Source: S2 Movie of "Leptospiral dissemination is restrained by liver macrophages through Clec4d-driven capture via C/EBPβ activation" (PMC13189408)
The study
The authors infect mice intravenously with the pathogenic spirochete Leptospira interrogans and ask which organs and cells take up circulating bacteria in the first hour, and by what mechanism.

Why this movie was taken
It compares bacteria in the liver of living mice with and without treatment to deplete macrophages. Two intravital microscopy panels are side by side: left, labelled WT, the control (PBS according to the paper); right, labelled CLL, a mouse given clodronate liposomes intravenously 24 h before infection to deplete liver macrophages. Green (Lep): FITC-labelled leptospires, 10⁸ injected intravenously. Red (KC): Kupffer cells, the liver's resident macrophages, stained with AF647 anti-F4/80. Cyan (Vasculature): sinusoid endothelium stained with AF594 anti-CD31. The printed clock runs from 0 to about 48 s (read as h:min:s:ms). The paper places imaging at, or within, 10 min after infection; how clock zero relates to injection is not stated. Scale bar 10 µm in each panel.

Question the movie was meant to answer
How do leptospires behave in the liver sinusoids, where are they relative to Kupffer cells, and does this differ between control and clodronate-treated mice?

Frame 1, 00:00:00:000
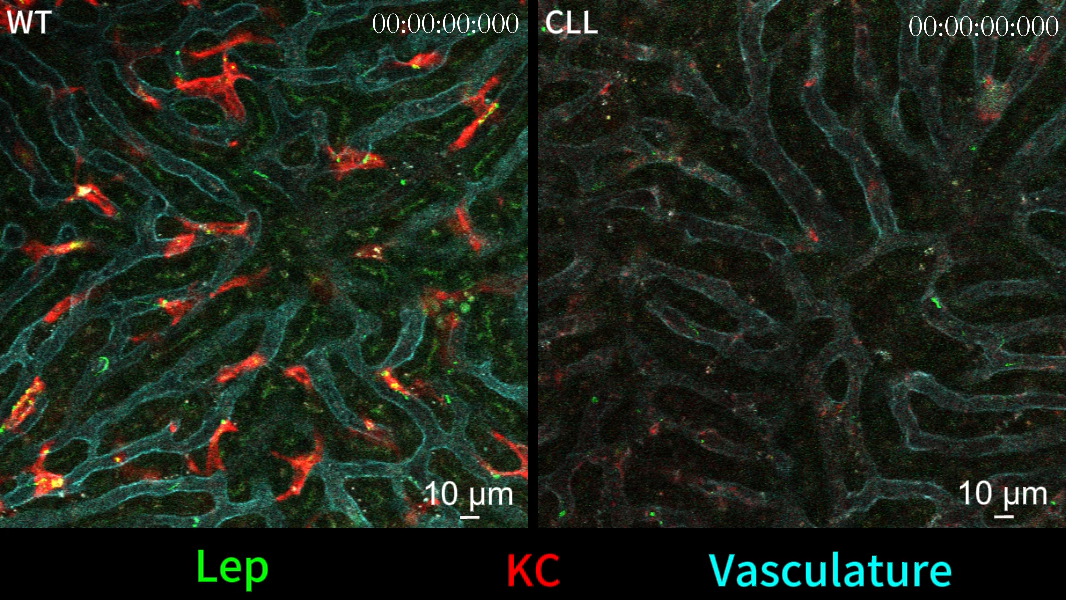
The liver is filtering spirochetes from slow, low-pressure blood. Its sinusoids, outlined by CD31, branch and rejoin between darker plates of hepatocytes, and Kupffer cells normally sit inside these channels, anchored to the endothelium, where their surface receptors can catch passing particles. The experiment asks whether leptospires, thin and motile, are held by these macrophages, and what they do when the macrophages are missing. Clodronate liposomes test this because phagocytes ingest them and die from the released drug.

In the control, F4/80-positive Kupffer cells are abundant, many elongated or branched along the sinusoids. Leptospire signal already overlaps several of them, so capture probably began before clock zero, although overlap alone cannot separate surface binding from engulfment. A few bacteria lie apart from these cells. The faint FITC-channel streaks within the hepatocyte plates may be autofluorescence or dye in bile canaliculi, so I would not count them as bacteria.

In the treated liver, depletion looks extensive: only small F4/80-positive fragments or remnants persist, while the sinusoidal network remains recognizable. Several short, bright leptospires lie in or along sinusoids without an evident Kupffer cell, so some bacteria are present there without macrophages. Whether they are adherent, crawling or drifting cannot be told from one frame.

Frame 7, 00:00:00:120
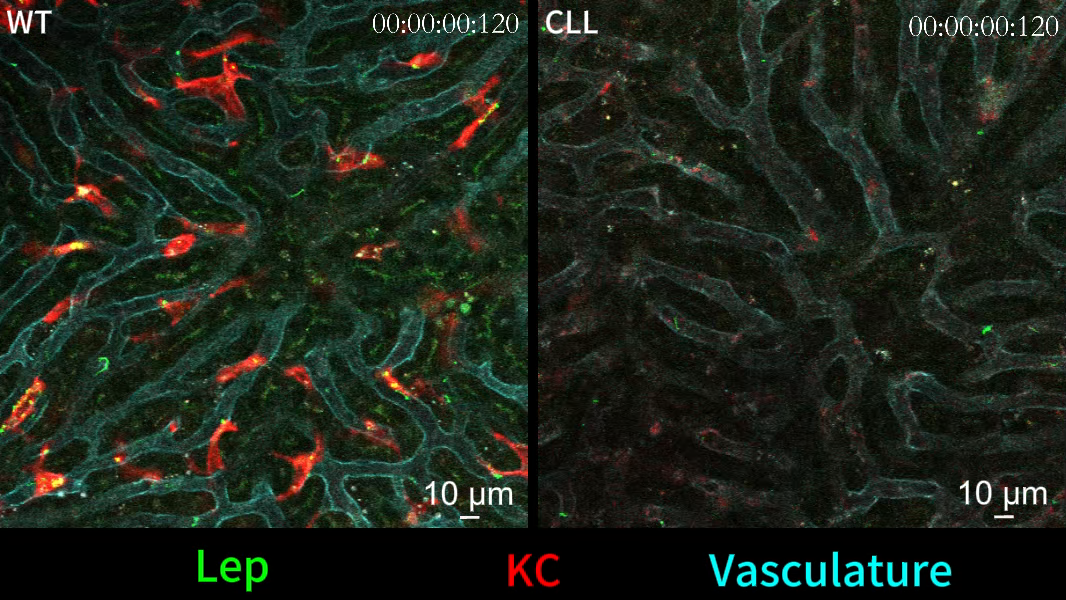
Blood flow carries free leptospires through both livers, while Kupffer cells in the control keep theirs in place: FITC signal on these sessile cells holds its position as sinusoidal blood passes. Small changes in their outlines probably reflect breathing-related focal shift. A curled bacterium away from any obvious Kupffer cell also keeps its site but changes from a closed curve to a hook, probably flexing while tethered, although rotation could look similar. A thin leptospire near the less vascularized centre is not held: it travels about 20 µm and turns as it goes. The last clock field counts frames, twelve to the second, so this takes about half a second, or roughly 40 µm/s.

In the depleted liver, a bright leptospire leaves a sinusoid bend and is followed down the same channel in successive scans, about 22 µm in the first step and 8 µm in the next. Both bacteria outrun the roughly 20 µm/s reported for swimming Leptospira [PMC7434897], so blood probably carries them. The treated one is already slowing, perhaps because it has begun to touch the wall or met slower blood.

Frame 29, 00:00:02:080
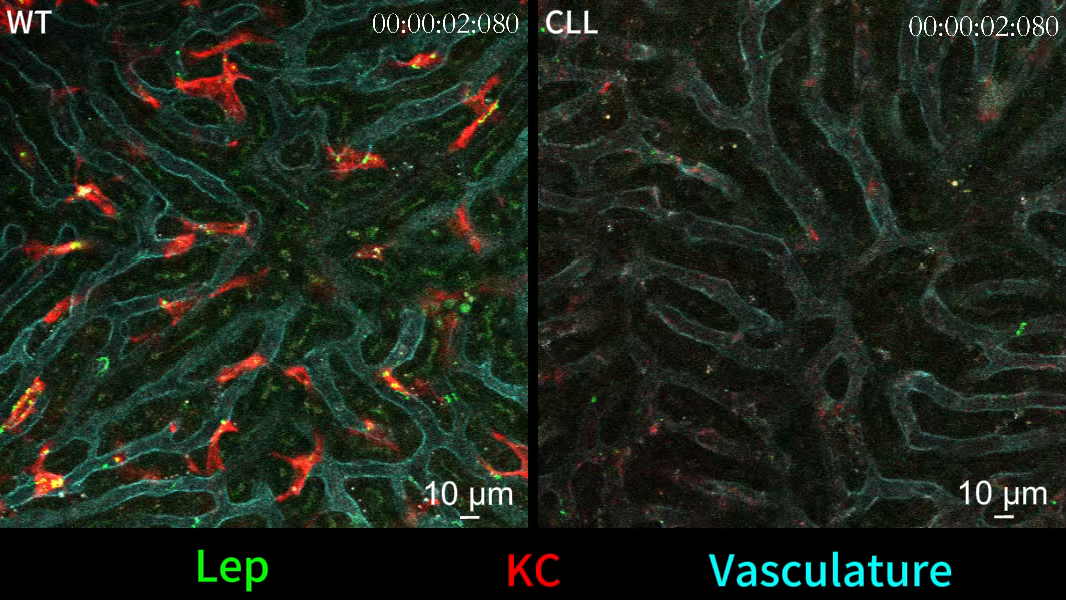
Free leptospires in both livers slow from being carried to lingering at one place, and in the control this happens away from the macrophages too. The thin leptospire near the centre comes to rest within about 0.3 s and then keeps its site, only changing tilt. It is a second bacterium, after the hooked one, held where no Kupffer cell is evident, so endothelium or a process outside the plane may be holding it. Another control leptospire moves more gradually, about 8 µm in under 2 s, toward one already held beside the tip of a Kupffer cell. That pace is far below the flow-carried step seen earlier and fits sliding, crawling or drift along a surface. Kupffer cells keep their own FITC signal, and their outlines change together with neighbouring vessels, as expected of tissue motion.

In the depleted liver, the leptospire that had left the bend now lingers near the junction for more than a second, advancing only about 10 µm and twisting, then starts forward again. The same bacterium therefore alternates between carriage and near-arrest, as expected of brief, weak contact with the wall. A few others remain fixed, so losing macrophages does not abolish all retention.

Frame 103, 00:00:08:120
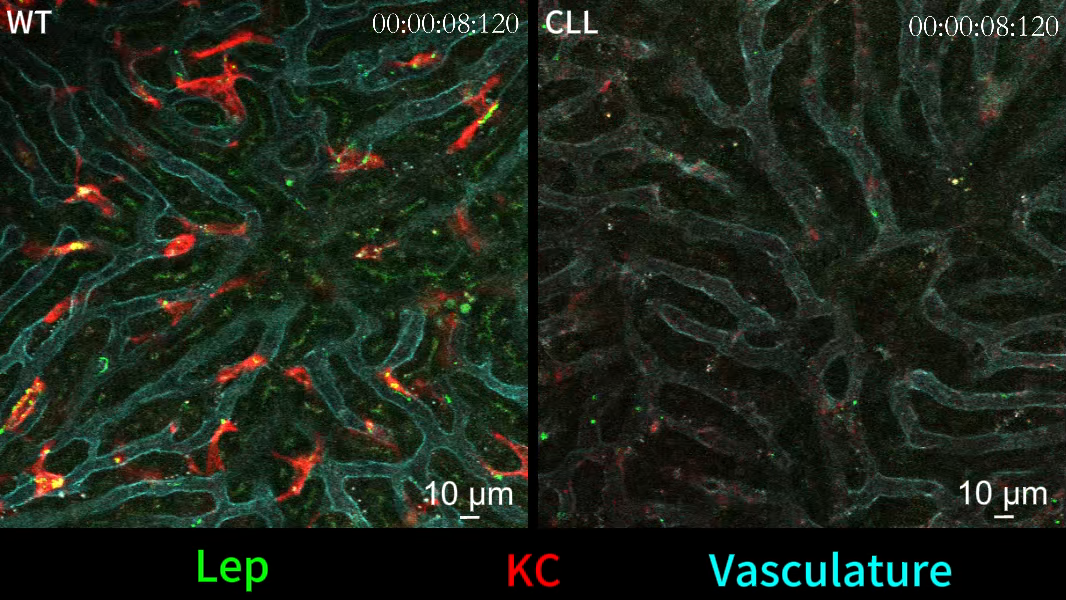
Leptospires settle at new sites in both livers during these 6 s. In the control, the one approaching the tip of a Kupffer cell slides just past the bacterium already held there, reverses, and by about 5 s has merged with it. From then on the two FITC signals sit together at the tip. This looks like capture, or adhesion to a bacterium already bound, but it cannot show engulfment. Other Kupffer cells keep their signal. The hooked bacterium and the thin one near the centre stay at their sites, the thin one tipping end-on for a moment, while a new bright leptospire reaches the same central region at the end. One or two others appear only briefly in sinusoids.

In the depleted liver, one leptospire shoots about 37 µm between two scans, over 100 µm/s, then slows and leaves the field. Another settles from about 4 s at the lower end of a long sinusoid. The clearest arrest comes at 7–8 s: a leptospire beside a ring-shaped sinusoid junction moves about 17 µm, with shorter and shorter steps, and stops next to a cluster of F4/80-positive fragments. Residual macrophage material may hold it, although endothelium alone could too. Retention is therefore still possible after depletion, and bacteria turn over in both livers.

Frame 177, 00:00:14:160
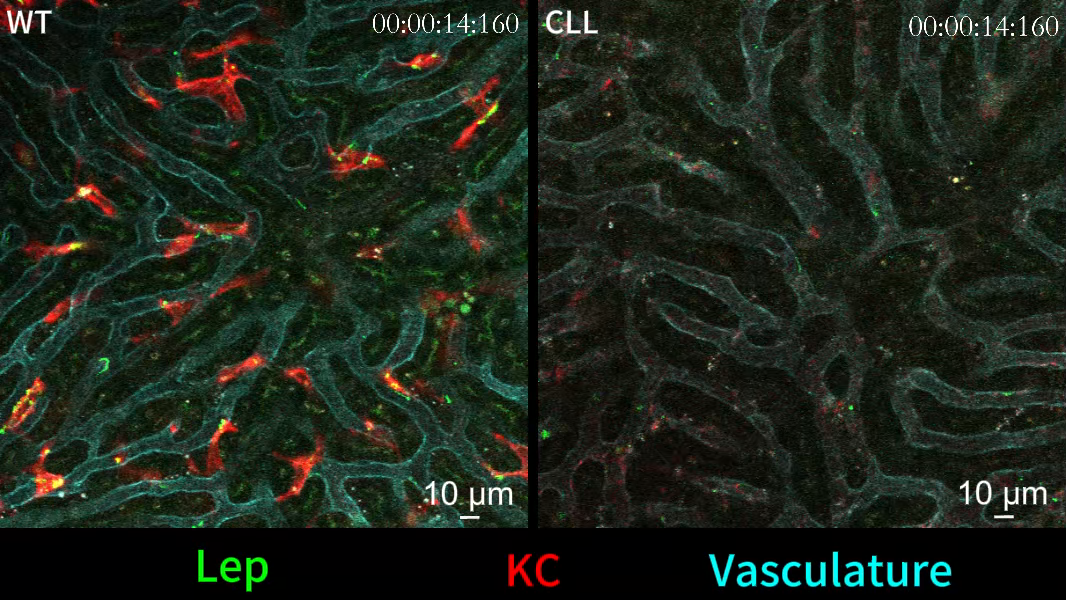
In the control, Kupffer cells appear to catch passing leptospires. About 3 s into the interval, FITC signal arrives where two macrophages nearly meet at a sinusoid bend. It then sits in two places, at the tip of the rounded cell and along the underside of the elongated one, so either two bacteria have landed or one is stretched and writhing between them. Both signals are still there 3 s later. That fits surface binding, since it is too early to infer engulfment. Other leptospires appear singly in sinusoids and are gone at the next scan, so not every passage ends in capture. The hooked bacterium and the thin one near the centre stay at their sites away from Kupffer cells, each flexing or tilting slightly.

In the depleted liver, the leptospire that stopped at the ring-shaped junction does not move from its place for the full 6 s, still beside the F4/80-positive fragments. FITC signal at the end of the long sinusoid and a bacterium at the field edge also hold, while others pass. Endothelium or macrophage remnants therefore keep some bacteria firmly, at least for seconds.

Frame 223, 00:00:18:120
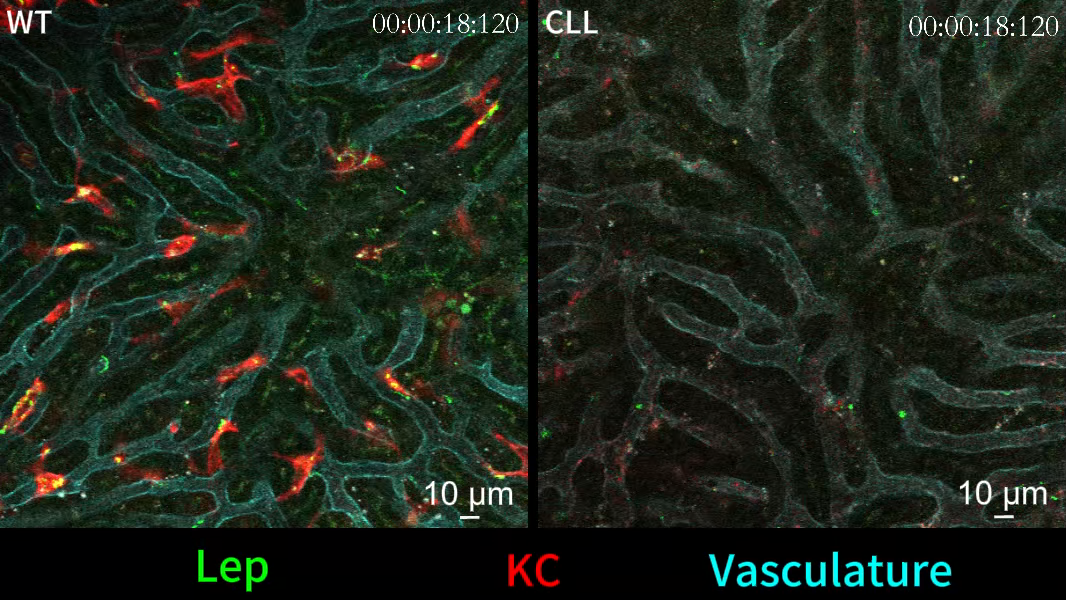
A leptospire in the control can run along a Kupffer cell without being caught. From about 17.8 s a compact FITC signal moves over the large branched macrophage, roughly 16 µm in two-thirds of a second, and is still moving at the end. The cell's F4/80 outline does not change. Arrival next to a macrophage is therefore not enough; some bacteria probably fail to engage a receptor, or pass just above or below the cell. The signals caught earlier at the sinusoid bend both remain. The one under the elongated cell dims and returns as the tissue moves through focus, which fits continued binding better than release. On the Kupffer cell near the centre, one bound signal looks curled for a single scan, and a patch at its edge flickers at a fixed place, so I would not call that a failed catch. The hooked bacterium keeps its site.

In the depleted liver, one leptospire appears at a hairpin bend and slides about 13 µm along it in 2 s, and an elongated one begins to move along a looped sinusoid at about 9 µm/s. The leptospires at the ring-shaped junction and at the end of the long sinusoid do not move. Slow surface travel and firm arrest therefore coexist without intact Kupffer cells.

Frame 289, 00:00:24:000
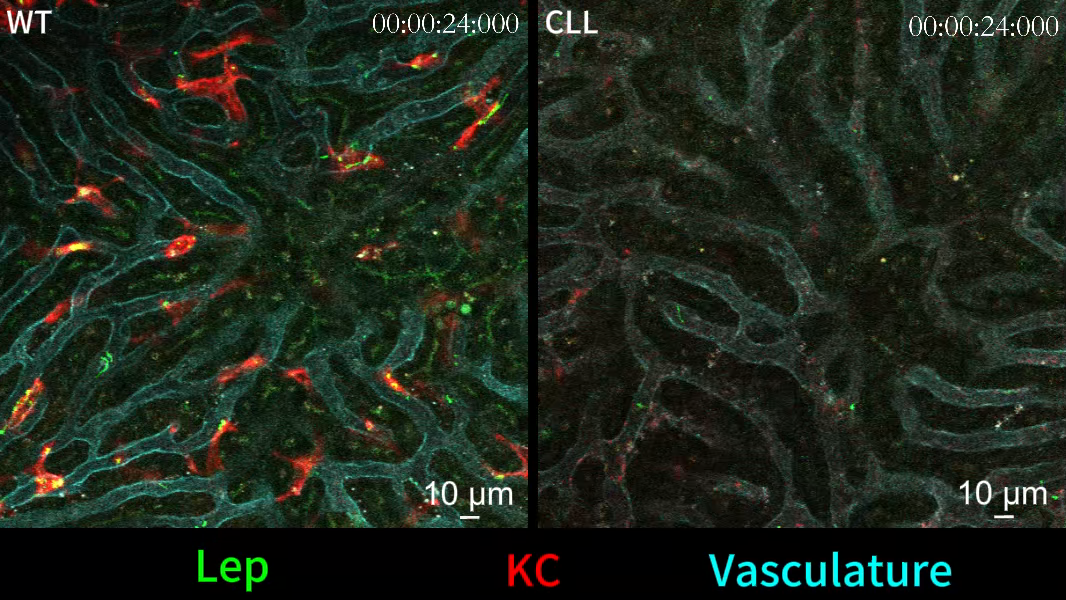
A Kupffer cell in the control appears to capture a new leptospire. At about 22.2 s an FITC streak appears on the macrophage near the centre, lengthens over the next two scans to about 12 µm and then stays, while the two signals already on the cell keep their places. One bacterium landing and lying down along the surface explains this best, since F4/80 does not brighten as it would if the cell had simply come into focus. The leptospire on the branched Kupffer cell instead runs on and leaves it by 19.5 s, about 40 µm in under 2 s, so capture is selective or partly a matter of chance. The hooked bacterium keeps its site, and extra strands lie against it briefly, probably other bacteria touching it or rapid writhing.

In the depleted liver, the leptospire at the hairpin keeps sliding at about 7 µm/s, halts at the next corner for about 2 s and is then gone. The elongated one travels about 60 µm along the looped sinusoid, at roughly 12 µm/s, with its body often lying across the channel. A leptospire swimming along its own axis would not travel sideways, so slow blood probably pushes it. The bacterium at the ring-shaped junction stays put.

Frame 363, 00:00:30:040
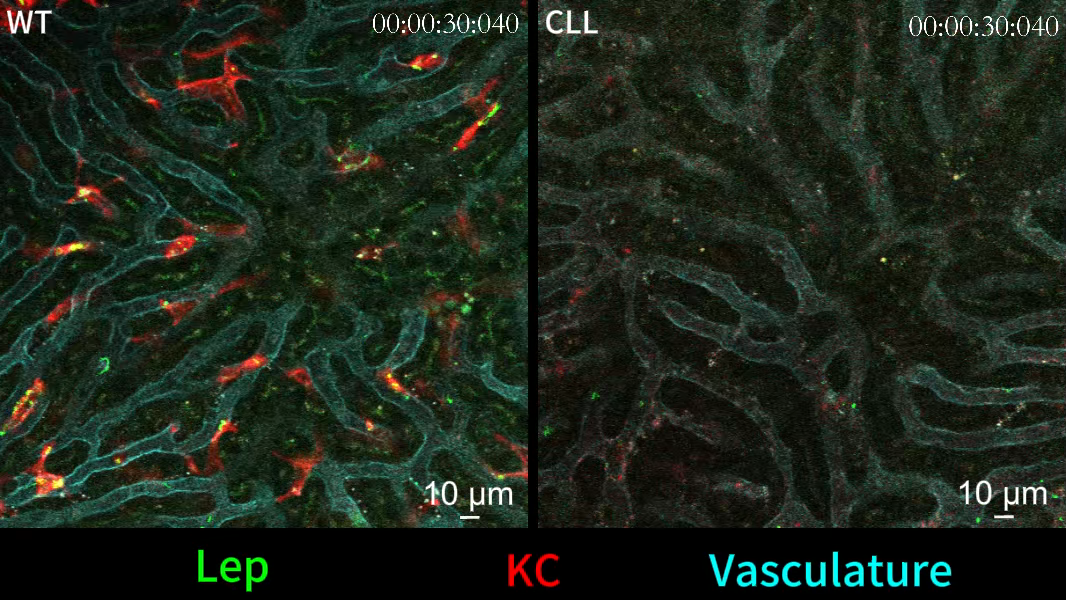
A leptospire in the depleted liver travels along one sinusoid without being caught. It appears at the bend of a hairpin-shaped vessel at about 24.5 s and is followed scan by scan along one limb until about 28.5 s, covering roughly 70 µm. Its pace is uneven, pausing twice and averaging just under 20 µm/s. Another bacterium here has moved at over 100 µm/s, so this one is not in free flow and is probably swimming, crawling or being dragged along the endothelium with intermittent adhesion. The elongated leptospire has reached the far end of the looped sinusoid and is then lost. The one at the ring-shaped junction stays beside its F4/80-positive fragments.

In the control, attachment away from Kupffer cells proves reversible: the thin leptospire near the centre, held for about 23 s, shifts along at 24.2 s and is gone by the next scan or two. Kupffer cells are steadier. The new strand on the cell near the centre remains, bending slightly, and a compact FITC signal lands on the lower process of another macrophage at about 29.5 s and is still there at the end. A second bacterium follows the earlier path to the one held at a Kupffer cell tip, and within a second no longer reads separately. The hooked bacterium has lost its extra strands.

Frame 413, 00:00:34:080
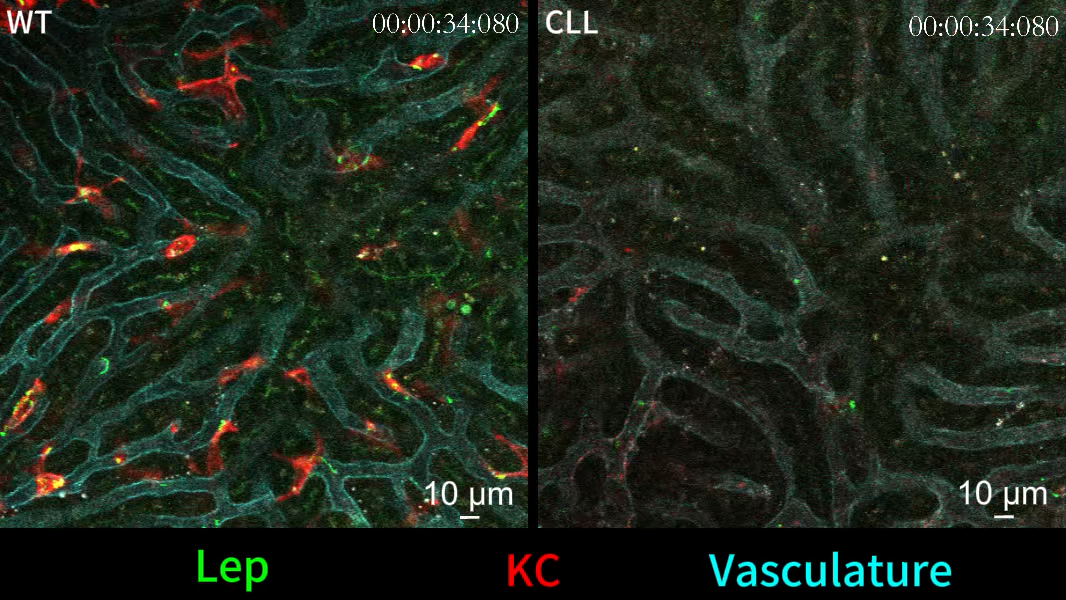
In the depleted liver, a leptospire is swept past a macrophage remnant and then comes to rest without one. Between about 32 and 33.5 s a compact bacterium rounds a curved sinusoid at nearly 50 µm/s and passes a bright F4/80-positive remnant with no pause. A streak then appears about 20 µm beyond it and, from 34.2 s, a small FITC signal sits at that place, probably the same bacterium stopping. If so, nearness to a remnant did not decide where it was held, and endothelium is the likelier anchor there. The leptospire at the ring-shaped junction also holds, beside other F4/80-positive fragments, as does one at the field edge.

Kupffer cells in the control keep their FITC signal for another 4 s, including the one acquired just before 30 s. The strand on the cell near the centre keeps shifting within its outline, as expected if part of the bacterium is free to writhe. The hooked leptospire keeps its site. At the end a thin leptospire lies in a sinusoid beside a lower Kupffer cell, but one sighting cannot tell capture from passage. Two rounded FITC bodies, about 5 µm wide and fixed next to diffuse F4/80 signal, are too broad for single spirochetes. They may be clumped bacteria, or cells holding dye or autofluorescent material.

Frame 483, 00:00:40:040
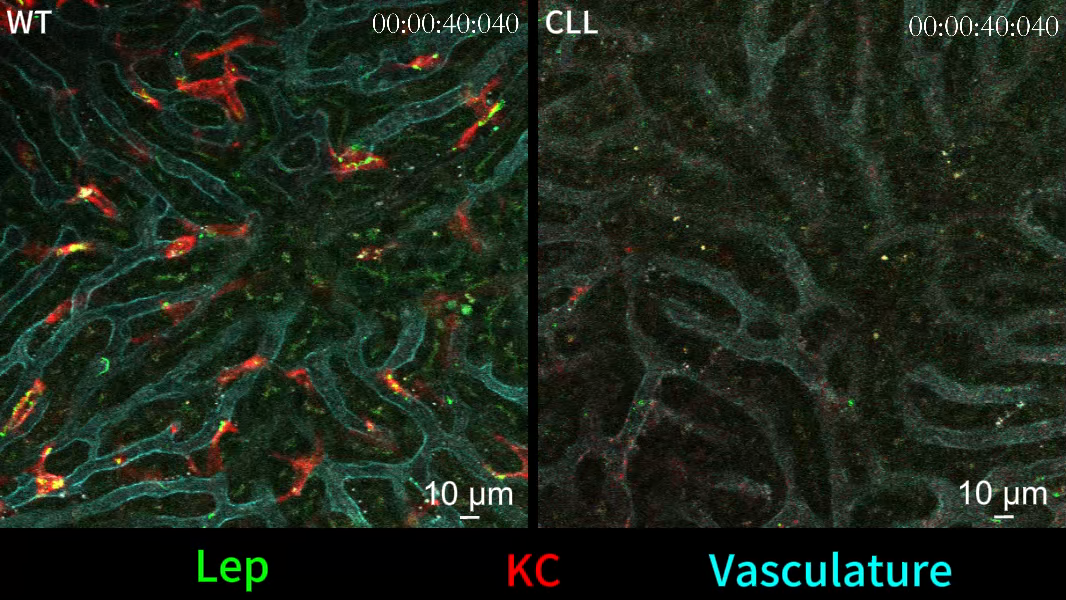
Kupffer cells in the control not only keep their leptospires but go on gaining them. At about 39.5 s a folded FITC strand appears on a small macrophage lining a curved sinusoid, where earlier scans showed only faint spots, and it stays in each later scan. Shortly before, from about 37 s, FITC signal strengthens again where two macrophages nearly meet at a sinusoid bend. Mean F4/80 there hardly changes, so new arrivals or bacteria shifting into the plane explain it better than the cells coming into focus. On the macrophage near the centre the strand looks sharper at the end, but that cell's F4/80 sharpens too, so I would not read this as new uptake. The thin leptospire beside the lower Kupffer cell is gone within about a second. The hooked bacterium and the rounded FITC bodies stay fixed.

In the depleted liver, the leptospire at the ring-shaped junction is still held, as are the one that stopped beyond the F4/80-positive remnant and one in a branching sinusoid. Few new bacteria appear. The optical plane has drifted so far that the vessel pattern no longer matches the start well, so fewer sightings need not mean less traffic.

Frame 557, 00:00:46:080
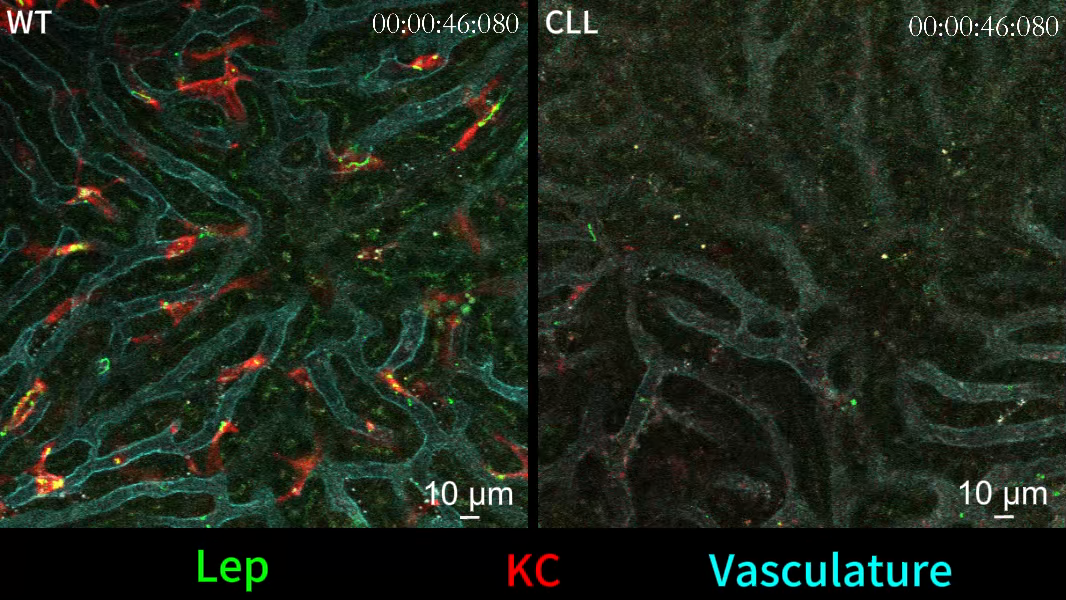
Kupffer cells in the control keep their bound leptospires through another 6 s, again without clear release. On the macrophage near the centre, the FITC signal ends as a distinct wavy strand, consistent with a bound spirochete still flexing, although the cell's own outline also shifts with focus. The hooked bacterium alternates between an open hook and a nearly closed loop at one site, which further supports tethering. Free leptospires appear briefly, including a short signal near a Kupffer cell at about 41 s that is gone a second later, so passage or failed contact continues beside stable capture.

In the depleted liver, the leptospire near the junction remains held, while the one in the branching sinusoid is no longer evident by the end. An elongated bacterium appears at about 45 s and lies roughly 15–20 µm away a second later, if it is the same cell. That suggests slow drift or motility along the wall, without an evident Kupffer cell to stop it.

